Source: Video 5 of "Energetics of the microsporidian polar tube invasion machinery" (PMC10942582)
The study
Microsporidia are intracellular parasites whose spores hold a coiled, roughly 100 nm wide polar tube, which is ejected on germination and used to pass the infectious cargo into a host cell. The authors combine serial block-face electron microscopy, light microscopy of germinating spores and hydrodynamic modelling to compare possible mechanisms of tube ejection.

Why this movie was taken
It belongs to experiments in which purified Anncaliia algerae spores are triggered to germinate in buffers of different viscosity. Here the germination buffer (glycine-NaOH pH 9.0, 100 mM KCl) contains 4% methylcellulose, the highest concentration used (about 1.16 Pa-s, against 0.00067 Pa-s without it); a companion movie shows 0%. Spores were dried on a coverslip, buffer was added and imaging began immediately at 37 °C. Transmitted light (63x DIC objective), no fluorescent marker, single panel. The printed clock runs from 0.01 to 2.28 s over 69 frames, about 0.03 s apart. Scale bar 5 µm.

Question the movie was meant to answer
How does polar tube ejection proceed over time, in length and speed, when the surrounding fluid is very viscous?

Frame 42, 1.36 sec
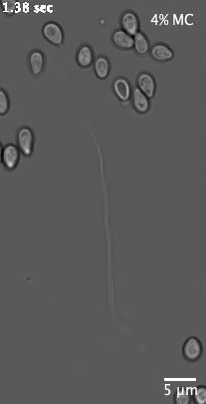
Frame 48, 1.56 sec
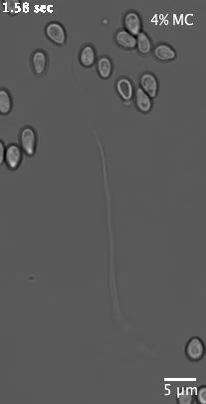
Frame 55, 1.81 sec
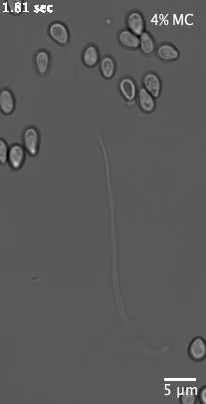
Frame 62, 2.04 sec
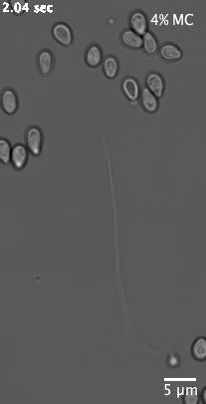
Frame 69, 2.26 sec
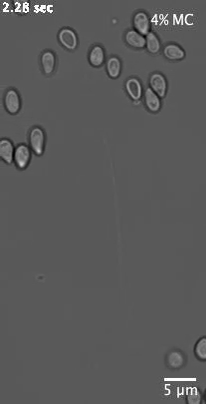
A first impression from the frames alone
The spore empties, the tube fades and cargo appears at the far tip within about two to three frames, as if the tube were a loaded, possibly widened column. Frames: after more than 1 s of stasis, the spore interior falls to fluid level at 1.98-2.04 s. In the same window a body appears more than 50 µm away, and the tube loses most of its contrast by 2.08 s. The body reaches about 2.4 µm, mostly by 2.14 s. Calculation: a 2.4 µm sphere holds about 7 µm³, while a 54 µm tube 100 nm wide holds about 0.4 µm³. If the body is all delivered material, either some 900 µm of 100 nm column passed in about 0.15 s (several mm/s, far above the ejection speed), or the tube was widened and already held much of the cargo (about 0.4 µm bore would hold all of it), or the body swelled with water after exit. The loss of tube contrast and the dimming of the body fit the last two. Inference: the static phase may be a loading phase followed by sudden discharge, rather than an idle pause.

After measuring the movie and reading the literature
A tube that dims as its cargo bursts out
In both filmed firings (2 of 2) the parasite spore loses most of its optical density well before the end, its tube stays visible for about a second, and then the tube dims within a few frames while a droplet appears at the far end and keeps growing and the spore shifts towards its tube.

A microsporidian spore must pass a cell body through a very thin tube. The first reader proposed that spore emptying, tube fading and cargo appearance happen together after an idle pause, and that the pause may be loading.

What fails comes first. The spore does not empty at that moment: about three quarters of its neighbour-normalised change precedes discharge, and the 0% spore is also low long before. The pause is not fully still. I looked for the travelling edge that a departing column should give; over the whole tube it is absent in both events. Compression and the 33 ms interval may hide it, but it is not evidence for drainage. In the 0% movie focus also drifted during discharge.

What stands, in 2 of 2 events: the spore loses density early, the tube stays dense, and then most of the tube dims within a few frames as a body appears at its tip. In the 4% movie focus was steady then: 12 of 12 other spore objects barely changed. The body goes on growing after the tube is dim, from 3.7 to 6.8 µm³ and from 2.4 to 6.4 µm³, so about half of its final size need not have crossed the tube in the burst. In both events the fired spore shifts towards its tube, by 1.04 and 0.77 µm, against at most 0.09 µm for 15 unfired spores.

A loaded, distended tube that discharges suddenly fits best, at about 65%. If the early body volume had filled the tube, its mean bore would be 0.24-0.30 µm, less than the reader's 0.4 µm but above the cryo-EM ranges for two other species. Swelling outside and dilution along the tube remain open. Cargo identity, dry mass, bore and the cause of the spore shift are untested here.

Most of this is known in kind. The same laboratory proposed cargo transit during the static phase, saw nuclei pause inside, and measured tube shortening after exit. The source paper's own kymograph shows the early dark spore and late tube dimming without comment in the passages read, and its Fig 5 shows the abrupt second stage. What is left is label-free timing, a volume budget and the spore shift, in two events. One consequence is worth checking: the source's 129-261 µm displacement assumes a 100 nm bore; at 0.24-0.30 µm it would be about 20-32 µm. Labelled cargo with quantitative phase imaging at higher frame rate would settle it.

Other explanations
1. Mostly post-exit swelling, little delivered in the burst, tube near 100-200 nm (about 20%, overlaps with the best explanation). For: about half of final volume appears after the tube dims, the body centre dims, and published filled tubes are narrower than my bore. Against: 1.7-2.4 µm³ is present within a few frames. Not excluded.
2. Refractive dilution: fluid replaces or mixes with contents along the tube, without plug flow (about 15%). For: no ordered front in 2 of 2 events. Against: coincidence with body growth. Not excluded.
3. Most cargo stays in the spore until discharge and crosses a constant 100 nm tube (about 5%). For: a small last fall in spore signal. Against: early spore loss in 2 of 2; 4 µm³ through 100 nm needs about 500 µm of column in about 0.1 s.
4. Focus or tilt (about 5% as full account). For: Video 4 focus drifts during discharge and the fired spore shifts in both, which could tilt the tube. Against: steady focus in Video 5, 12 of 12 other objects.
5. Video compression: freezes blocks and blurs timing by a frame or more; it may be why no front is resolved. It does not create the event.

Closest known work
NEAREST: PMC7526891 (opened), same species and lab. Static phase 790 ± 360 ms, hypothesised to be when cargo travels; nuclei enter before full extension and pause inside in all seven movies; round cargo at the tip; A. algerae tubes shorten by 3% after emergence. Same: cargo in the tube before a sudden exit, then shortening. Left as new: label-free timing of spore and tube density, the body-growth budget and the spore shift at discharge, in two events.
PMC10931468 (opened), V. necatrix: filled tubes >120 nm, empty <120 nm, about fourfold volume; stasis during sporoplasm passage, shortening after. Same: widened loaded tube. Differs: static cryo-ET, other species.
PMC10865828 (opened), N. bombycis: 80-110 nm without and 120-205 nm with vesicles; sporoplasm 1.96 to 2.97 µm, rounding over about 10 min. Differs: minutes, not fractions of a second.
PMC10468886, PMC10381864 (reviews, opened): up to 600 nm during passage; stationary phase as the main sporoplasm transport period.
PMC10229552 (opened): sporoplasms in transit in A. algerae tubes.

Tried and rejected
Travelling emptying front: an apparent spore-to-tip order in the first eight or so bins of Video 4 (half-loss f48.4 to f49.4) did not hold along the rest of the tube and is absent in Video 5; I withdraw it and any speed from it. Tube width from ridge FWHM (0.34-0.48 µm in most segments before discharge): 2-3 pixels, optics-limited. Signed body intensity as mass: bright core and dark halo cancel. Off-path variance as noise floor: compression flattens the background to zero. Proximal fade at f24-30 of Video 5 as an early trailing edge: coincides with a focus change. Buckling from projected area: no step at discharge (+2.6% Video 5 f61-69; +2.9% Video 4 f47-52), but Video 4 area had already risen 6% at f40-47 while focus drifted, so this is uninformative there, and a dent along the optical axis would not be seen.

